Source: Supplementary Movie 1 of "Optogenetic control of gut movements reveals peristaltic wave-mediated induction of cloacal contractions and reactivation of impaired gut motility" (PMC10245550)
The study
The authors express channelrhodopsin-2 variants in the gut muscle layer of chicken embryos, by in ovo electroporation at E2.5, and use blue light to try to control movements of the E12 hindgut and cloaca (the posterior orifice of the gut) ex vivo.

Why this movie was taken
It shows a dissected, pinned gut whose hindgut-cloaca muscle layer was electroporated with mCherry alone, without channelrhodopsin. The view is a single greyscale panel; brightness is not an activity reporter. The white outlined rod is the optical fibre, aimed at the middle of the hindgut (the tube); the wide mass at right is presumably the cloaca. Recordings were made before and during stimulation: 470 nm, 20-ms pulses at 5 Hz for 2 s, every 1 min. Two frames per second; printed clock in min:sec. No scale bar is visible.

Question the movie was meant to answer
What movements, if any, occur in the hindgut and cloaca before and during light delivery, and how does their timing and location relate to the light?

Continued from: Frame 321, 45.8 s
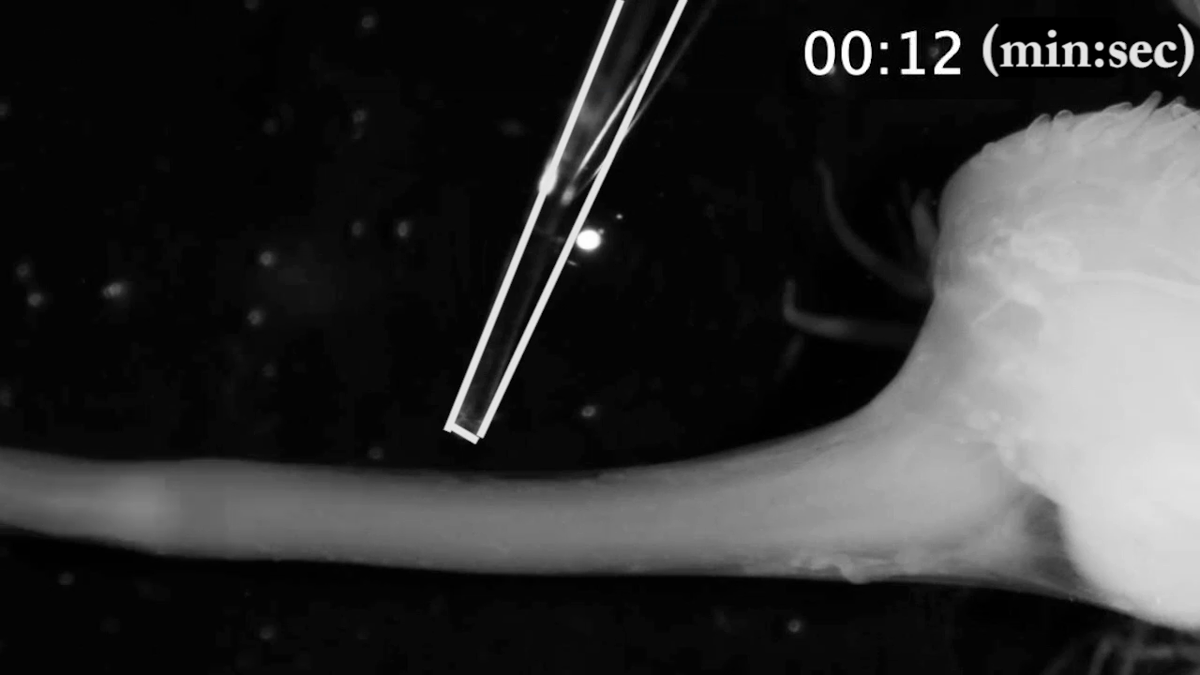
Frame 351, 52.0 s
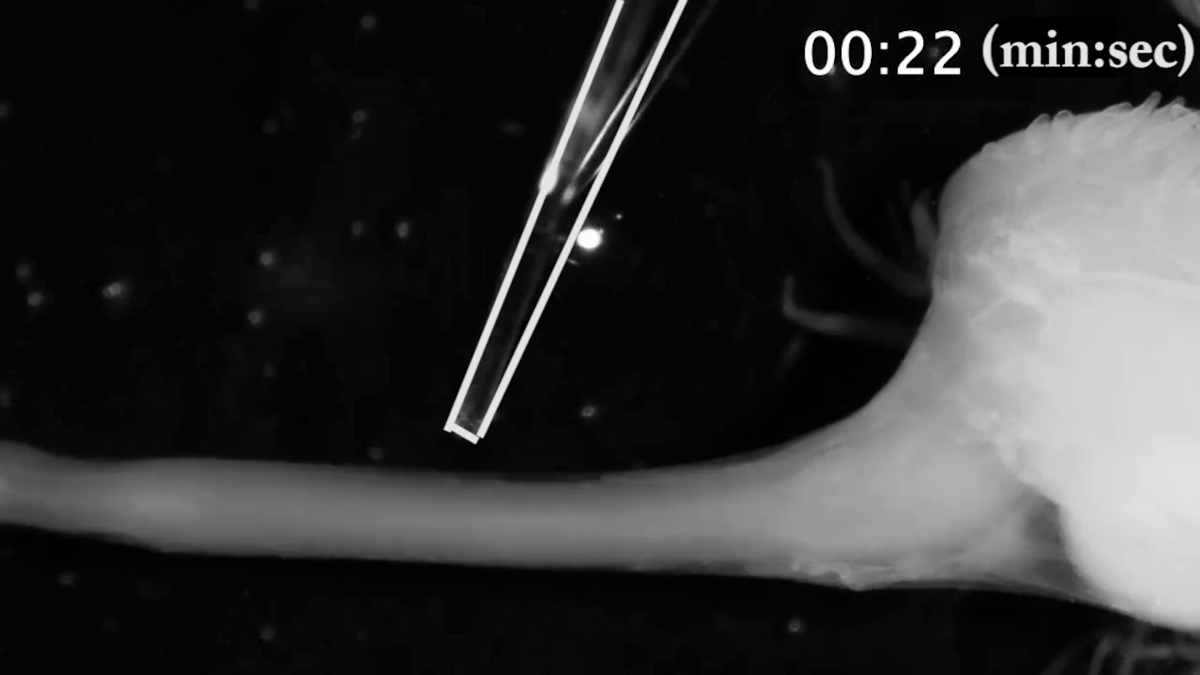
The hindgut carries the oral-end contraction toward the cloaca as an anally directed peristaltic wave, settling my last note's doubt about whether it was growing in place. The step between narrowed and wider tube lies oral to the fibre at clock 00:16, reaches the tube beneath it about 00:17, passes beyond it by 00:19, and by 00:22 the flare into the cloaca has narrowed.

Circular muscle probably tightens sequentially as excitation and calcium rises pass between coupled cells, with pacemaker cells or enteric neurons possibly helping. Much of the tube behind the front stays slimmer, suggesting contraction outlasts the front's passage, while the most oral visible stretch widens slightly and may be relaxing.

The muscle at the fibre joins only when the wave arrives, several seconds after the train, so this is not a contraction starting there. Without channelrhodopsin, spontaneous motility overlapping light remains likeliest. The cloacal body shows no strong contraction yet.

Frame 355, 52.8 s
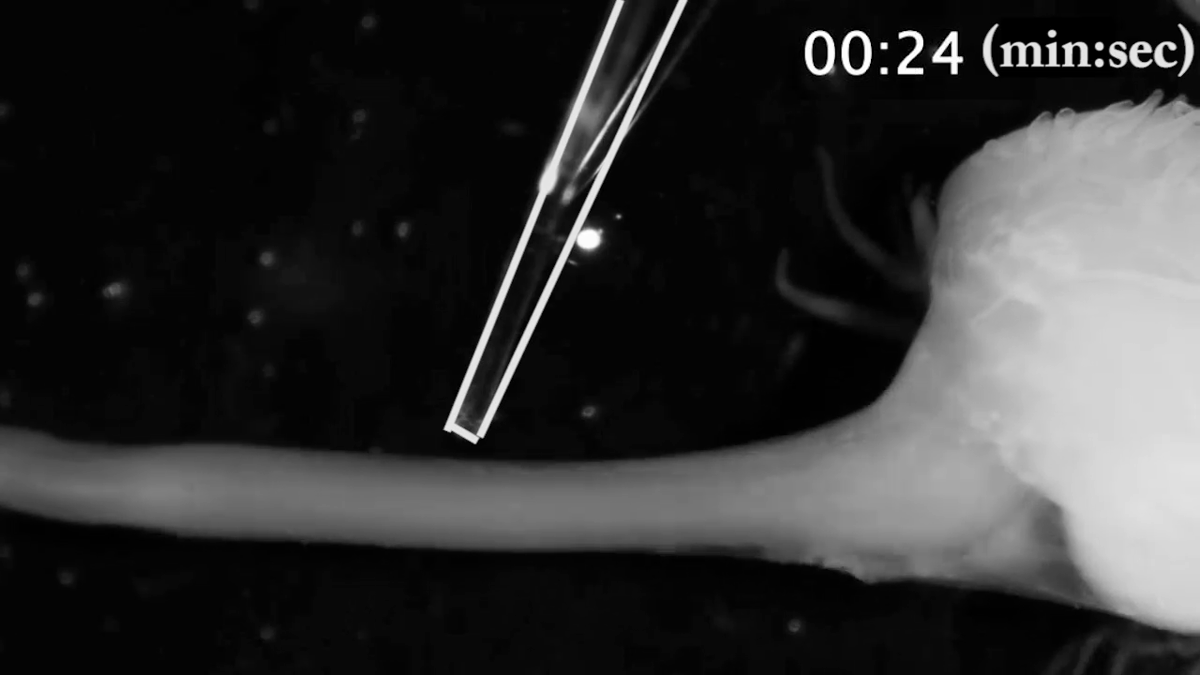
The cloaca now contracts and pulls the hindgut taut, about a second after the wave reaches the flare. Between clock 00:22 and 00:24 the whole visible tube, from oral end to flare, starts toward the fibre in the same half-second step and moves by about a fifth of its own calibre. The travelling front took several seconds to cover that length, so this is a mechanical tug rather than conducted contraction, and calibre beneath the tip hardly changes. It should not be read as muscle responding at the fibre.

The source is probably the cloaca. The junction moves slightly away from the tube, whereas longitudinal shortening of the hindgut should draw it the other way, and the filaments on the adjoining cloacal tissue begin to swing. In other E12 guts, acute cloacal contractions pull the hindgut in this way when a wave arrives (PMC8874353). The movement so far is weaker in the cloacal body than it was in the unlit recording.

The flare narrows by about a tenth more and meets the cloaca at a sharper angle, as circular muscle there tightens with the arriving wave and the pull stretches it. All this comes more than 10 s after the train ended and repeats the sequence seen without light, which fits spontaneous propagation better than a direct light effect.

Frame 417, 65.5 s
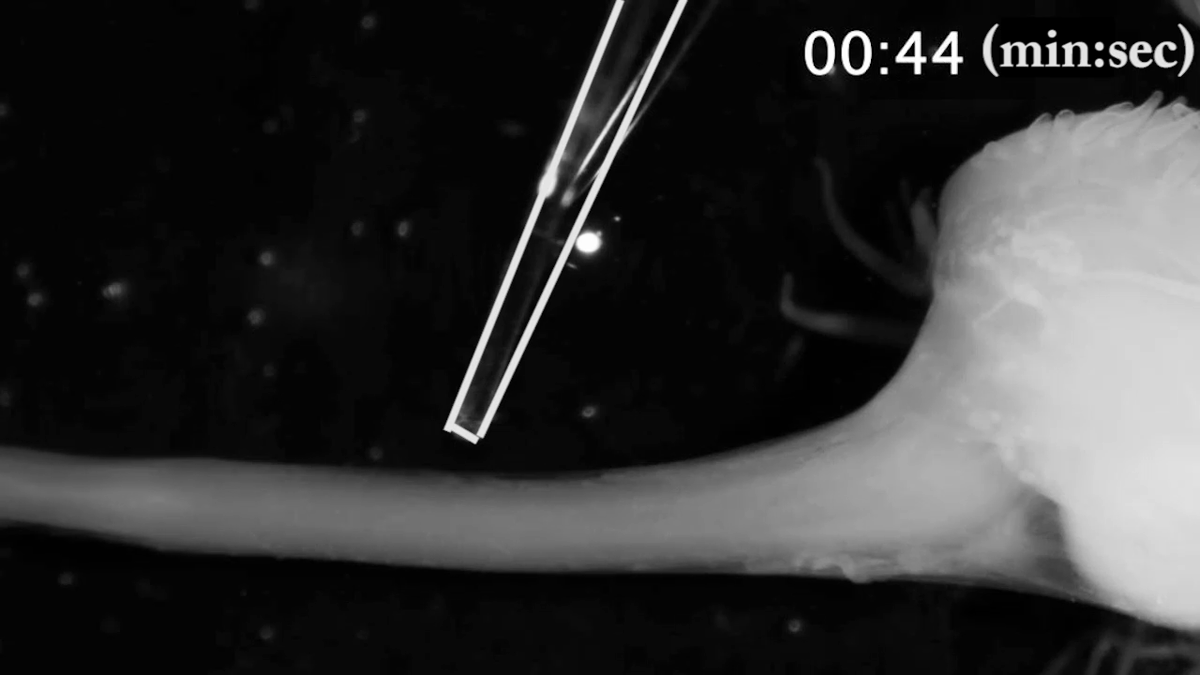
The cloaca finishes its contraction and the hindgut returns to rest. Cloacal tissue is displaced most at about clock 00:25, a second after the tube's own furthest shift, then returns most of the way by 00:34. The tube drops away from the fibre early, with half the distance regained by 00:25 and most by 00:31, and the flare, narrowest at about 00:25, widens again by 00:29. The pull on the pinned tube is probably easing as cloacal muscle relaxes, while falling calcium releases circular muscle at the junction and returning luminal fluid refills the flare.

Calibre beneath the fibre increases only slightly as the whole segment moves, supporting the view that its approach to the fibre was displacement. The cloacal body moves less than in the unlit recording, under half as far beside the junction, so this contraction was probably weaker, or the tissue was held differently.

As in the unlit recording, a wave and its cloacal contraction give way to quiet. No second stimulation bar appears through 00:44, so whether bouts lock to light is still untested.

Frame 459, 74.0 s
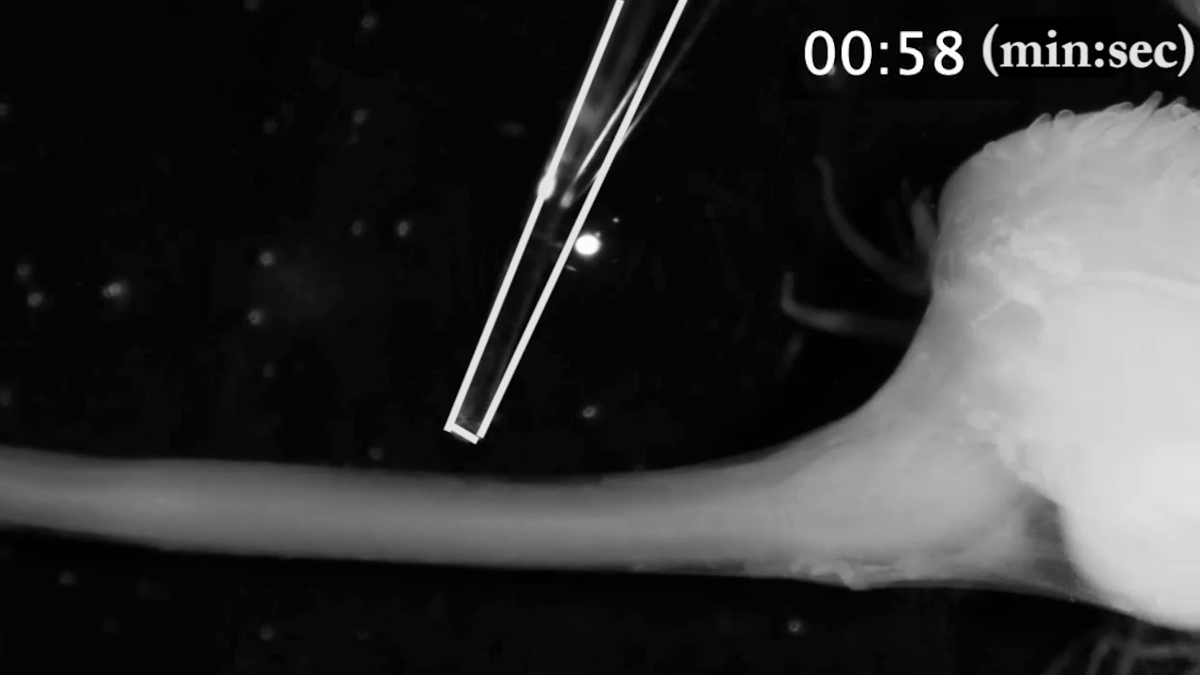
The hindgut launches a second anally directed wave of this recording, this time with no light train under way. After rest through clock 00:47, a narrowed band appears near its oral end at 00:48. The step between narrowed and wider tube then lies oral to the fibre at 00:51, has just passed it by 00:54, and reaches the flare by 00:56 to 00:58. The tube behind stays slimmer. Circular muscle is probably being recruited in sequence as calcium-linked excitation passes between coupled cells, pushing luminal contents ahead.

The route and roughly 10-s passage closely match the wave that overlapped the train, and the route also matches the faster unlit wave. The muscle at the fibre again joins only as the front arrives. Since the only marked train ended at 00:12, about 36 s before this onset, the wave is best read as spontaneous. It supports coincidence for the first wave's overlap with light, which its oral onset just before the bar already suggested. Two fronts about 36 s apart hint at a recurring pacemaker, probably oral to this view, but do not establish a period. The cloacal body has not visibly moved yet, although its filaments begin to stir at the very end.

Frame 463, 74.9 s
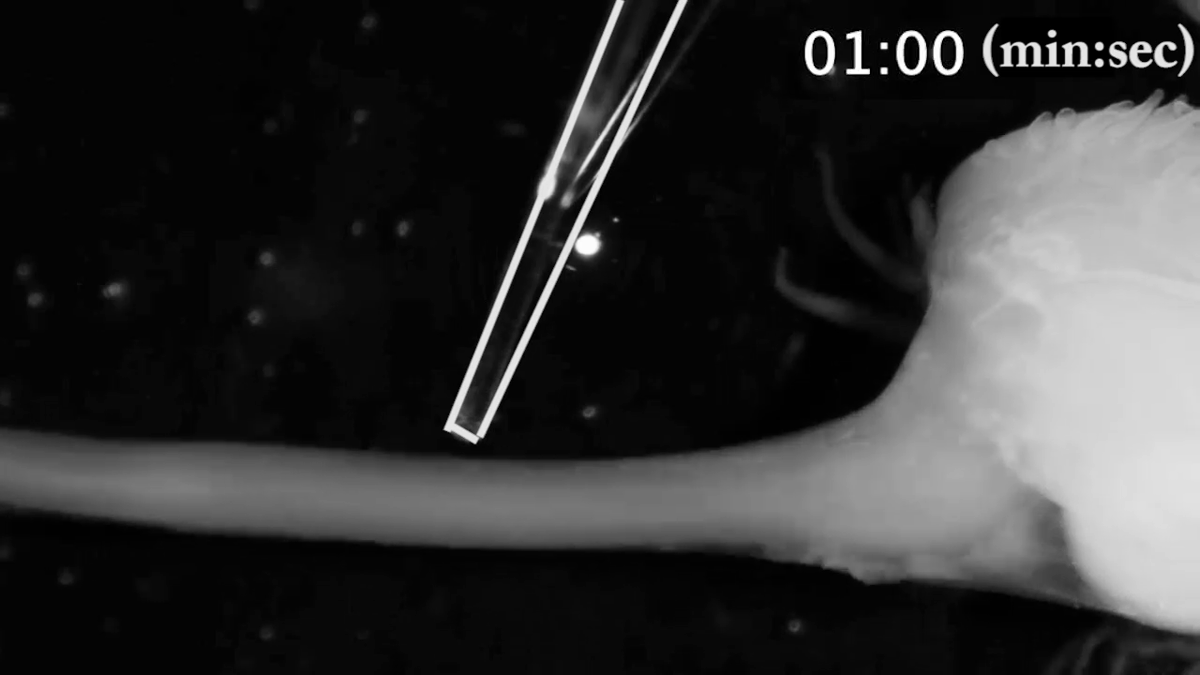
The cloaca contracts again as the second wave arrives, and tugs the hindgut as before. Between clock 00:58 and 01:00 the whole visible tube moves toward the fibre together by about a fifth of its calibre, with almost no narrowing beneath the tip. Near-simultaneous movement along a tube that the front took several seconds to cross points to a pull from one end. The junction shifts slightly away from the tube and the filaments swing with the cloacal tissue, so cloacal contraction is the likelier source than longitudinal shortening of the hindgut, which should draw the junction the other way.

The flare narrows by about a tenth and meets the cloaca at a sharper angle, so circular muscle there is probably tightening as excitation arrives through coupled cells, with stretch from the pull adding to it.

The order is the same as in the two earlier bouts: the wave reaches the flare, then the cloaca moves a second or two later. No stimulation bar is present, so neither the cloacal contraction nor the tube's approach to the fibre needs light.

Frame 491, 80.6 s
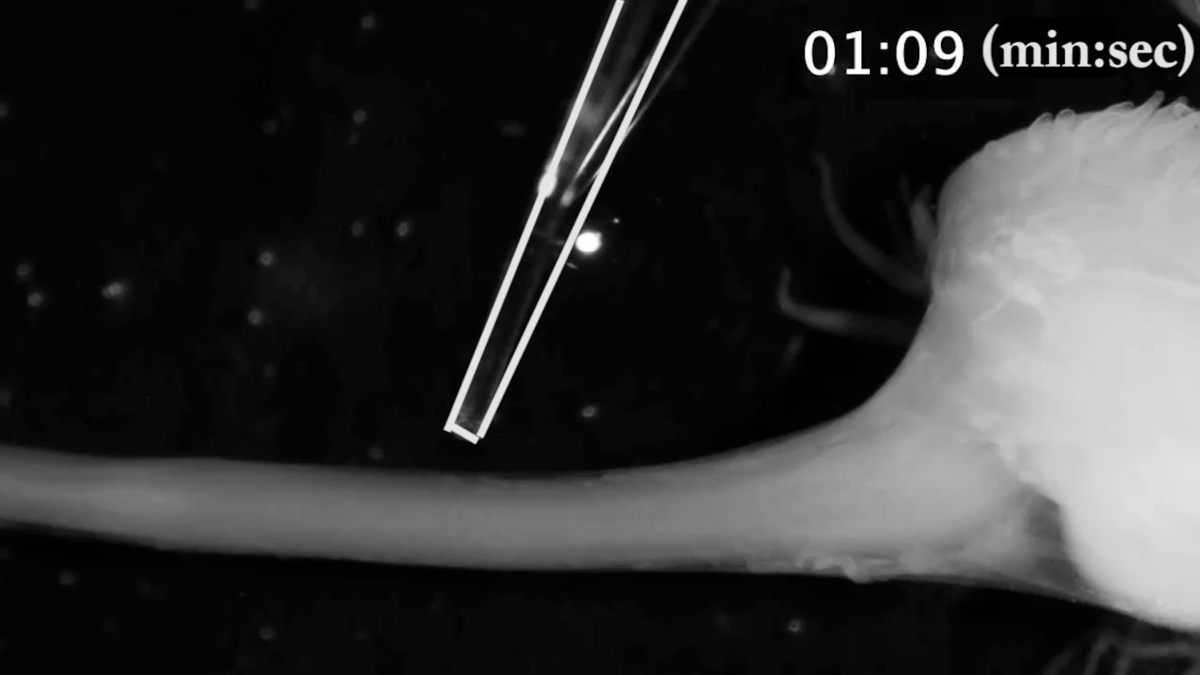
The cloaca and hindgut relax after the second wave. The tube drops away from the fibre mostly between clock 01:00 and about 01:03, then settles slightly through 01:09. Cloacal tissue beside the junction is displaced most at about 01:01 and returns more slowly, and the flare, narrowest at the same time, widens again by about 01:06. The pull on the pinned tube is probably easing as cloacal muscle relaxes, while circular muscle at the junction releases as calcium falls.

Calibre beneath the fibre hardly changes as the tube drops, so the earlier approach reversed without local relaxation there, again favouring displacement over contraction at the fibre. It recovers by only a few per cent through 01:09, so a little circular tone probably remains behind the wave.

No stimulation bar has appeared since the first train. With one train per minute, the next is expected near 01:10, when the muscle may still be partly refractory from this bout. Quiet after that train would therefore be weaker evidence of light insensitivity than quiet after a long rest.

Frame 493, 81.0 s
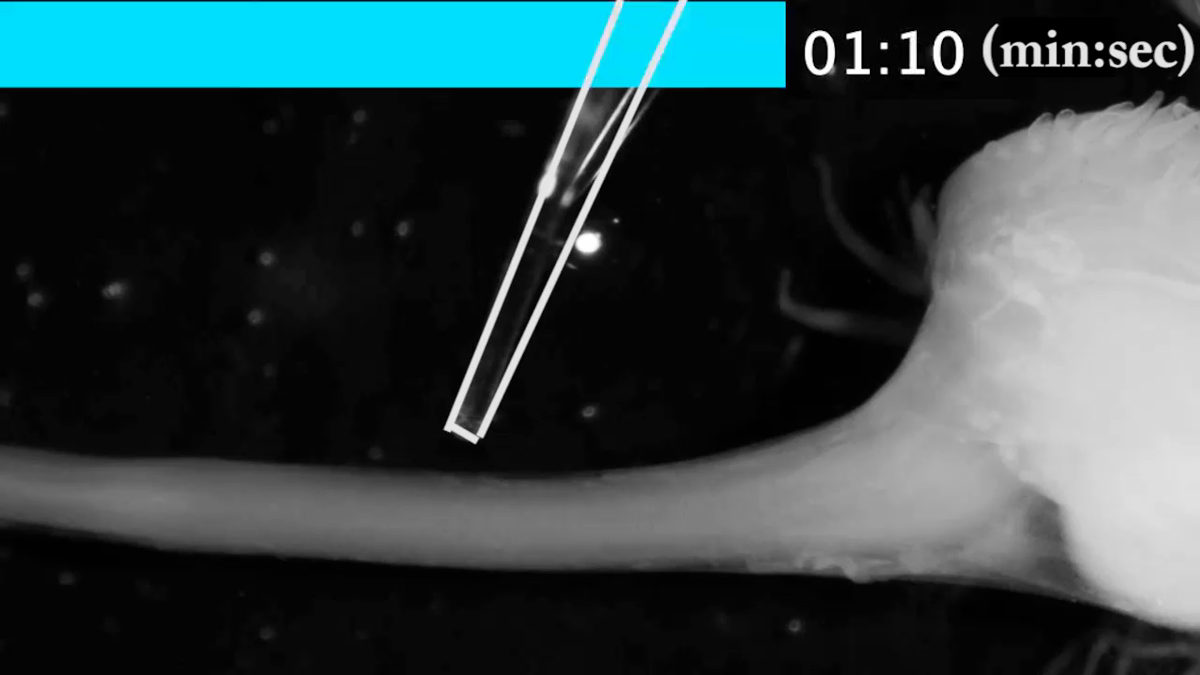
The hindgut is still at rest as its second marked light train begins. The stimulation bar appears at clock 01:10, one minute after the first, while the calibre beneath the fibre, the oral end, the flare and the cloacal margin all stay as they were at 01:09. At the first train the oral end was already moving when the bar appeared, so this train meets a quieter gut.

This is only the very start of a 2-s train, so the stillness shows the state the light meets rather than a failure to respond. Even where a channel depolarises smooth muscle within milliseconds, calcium entry and myosin activation usually delay visible shortening by a good fraction of a second or more. Here no introduced channel is present, so none of that should be triggered directly.

The last two wave fronts were about 36 s apart. If a pacemaker roughly keeps that interval, the next wave would start at the oral end around 01:24, well after this train. A contraction driven by light should instead begin within seconds of the bar, and at the fibre.

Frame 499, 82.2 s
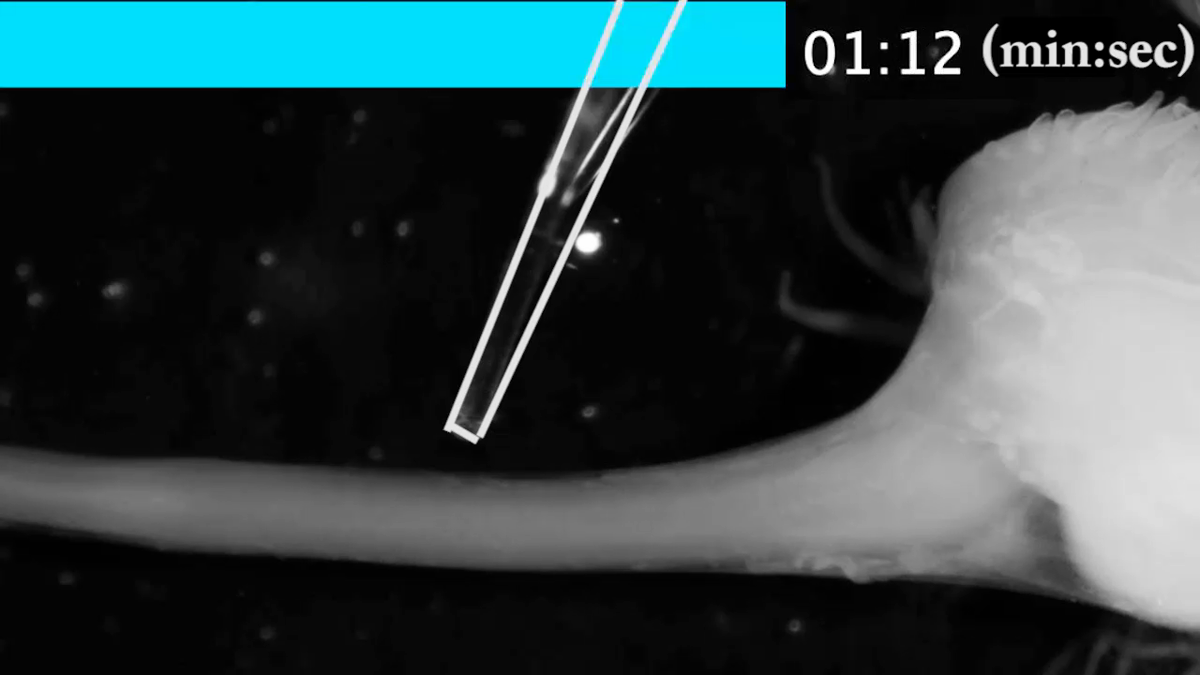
The hindgut stays at rest through essentially the whole second light train. While the stimulation bar is present from clock 01:10 to 01:12, the muscle beneath the fibre neither narrows nor bows, and the flare and cloacal margin hold their outlines. The fibre tip brightens briefly twice, as it did in the first train, probably pulses caught during exposures. Light is therefore very likely being emitted, though the dose reaching the muscle is unknown.

Without channelrhodopsin, these pulses have no introduced route to depolarise the muscle and open its voltage-gated calcium channels, so stillness is the expected result. Unlike during the first train, no waist forms at the oral end, which supports reading that earlier overlap as a wave already on its way. Two trains are few, the tissue may still be recovering from its last wave, and a contraction delayed by several seconds remains possible.

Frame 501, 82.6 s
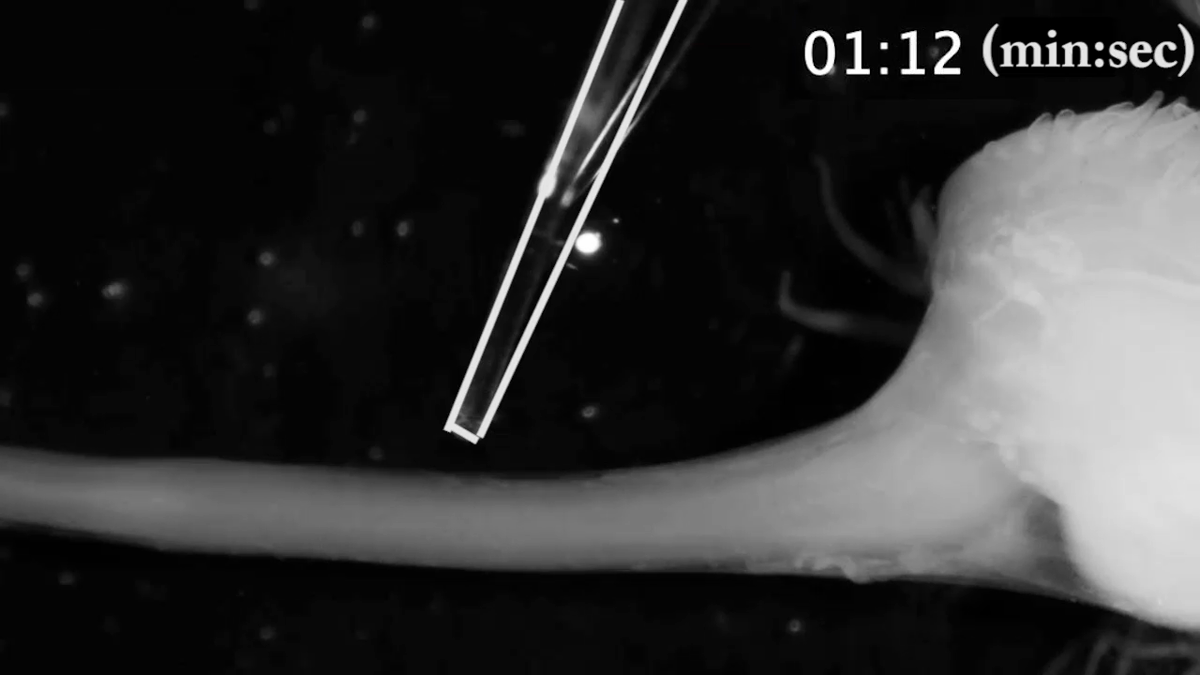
The hindgut is still at rest as the second light train ends. The stimulation bar disappears within clock 01:12, and across this half-second step the oral end, the muscle beneath the fibre, the flare and the cloacal margin do not visibly move. At the same point after the first train, the oral end was already narrowing, so the two trains have met the gut in different phases of its own activity and movement does not consistently accompany light.

The end of the light also provokes no immediate twitch or relaxation. Circular and longitudinal muscle probably remain at low tone, with no introduced channel to depolarise them. Smooth muscle can shorten seconds after excitation, so the next several seconds are the real test: a constriction starting beneath the fibre would suggest a delayed light or heat effect, whereas one entering from the oral end would fit another spontaneous wave.

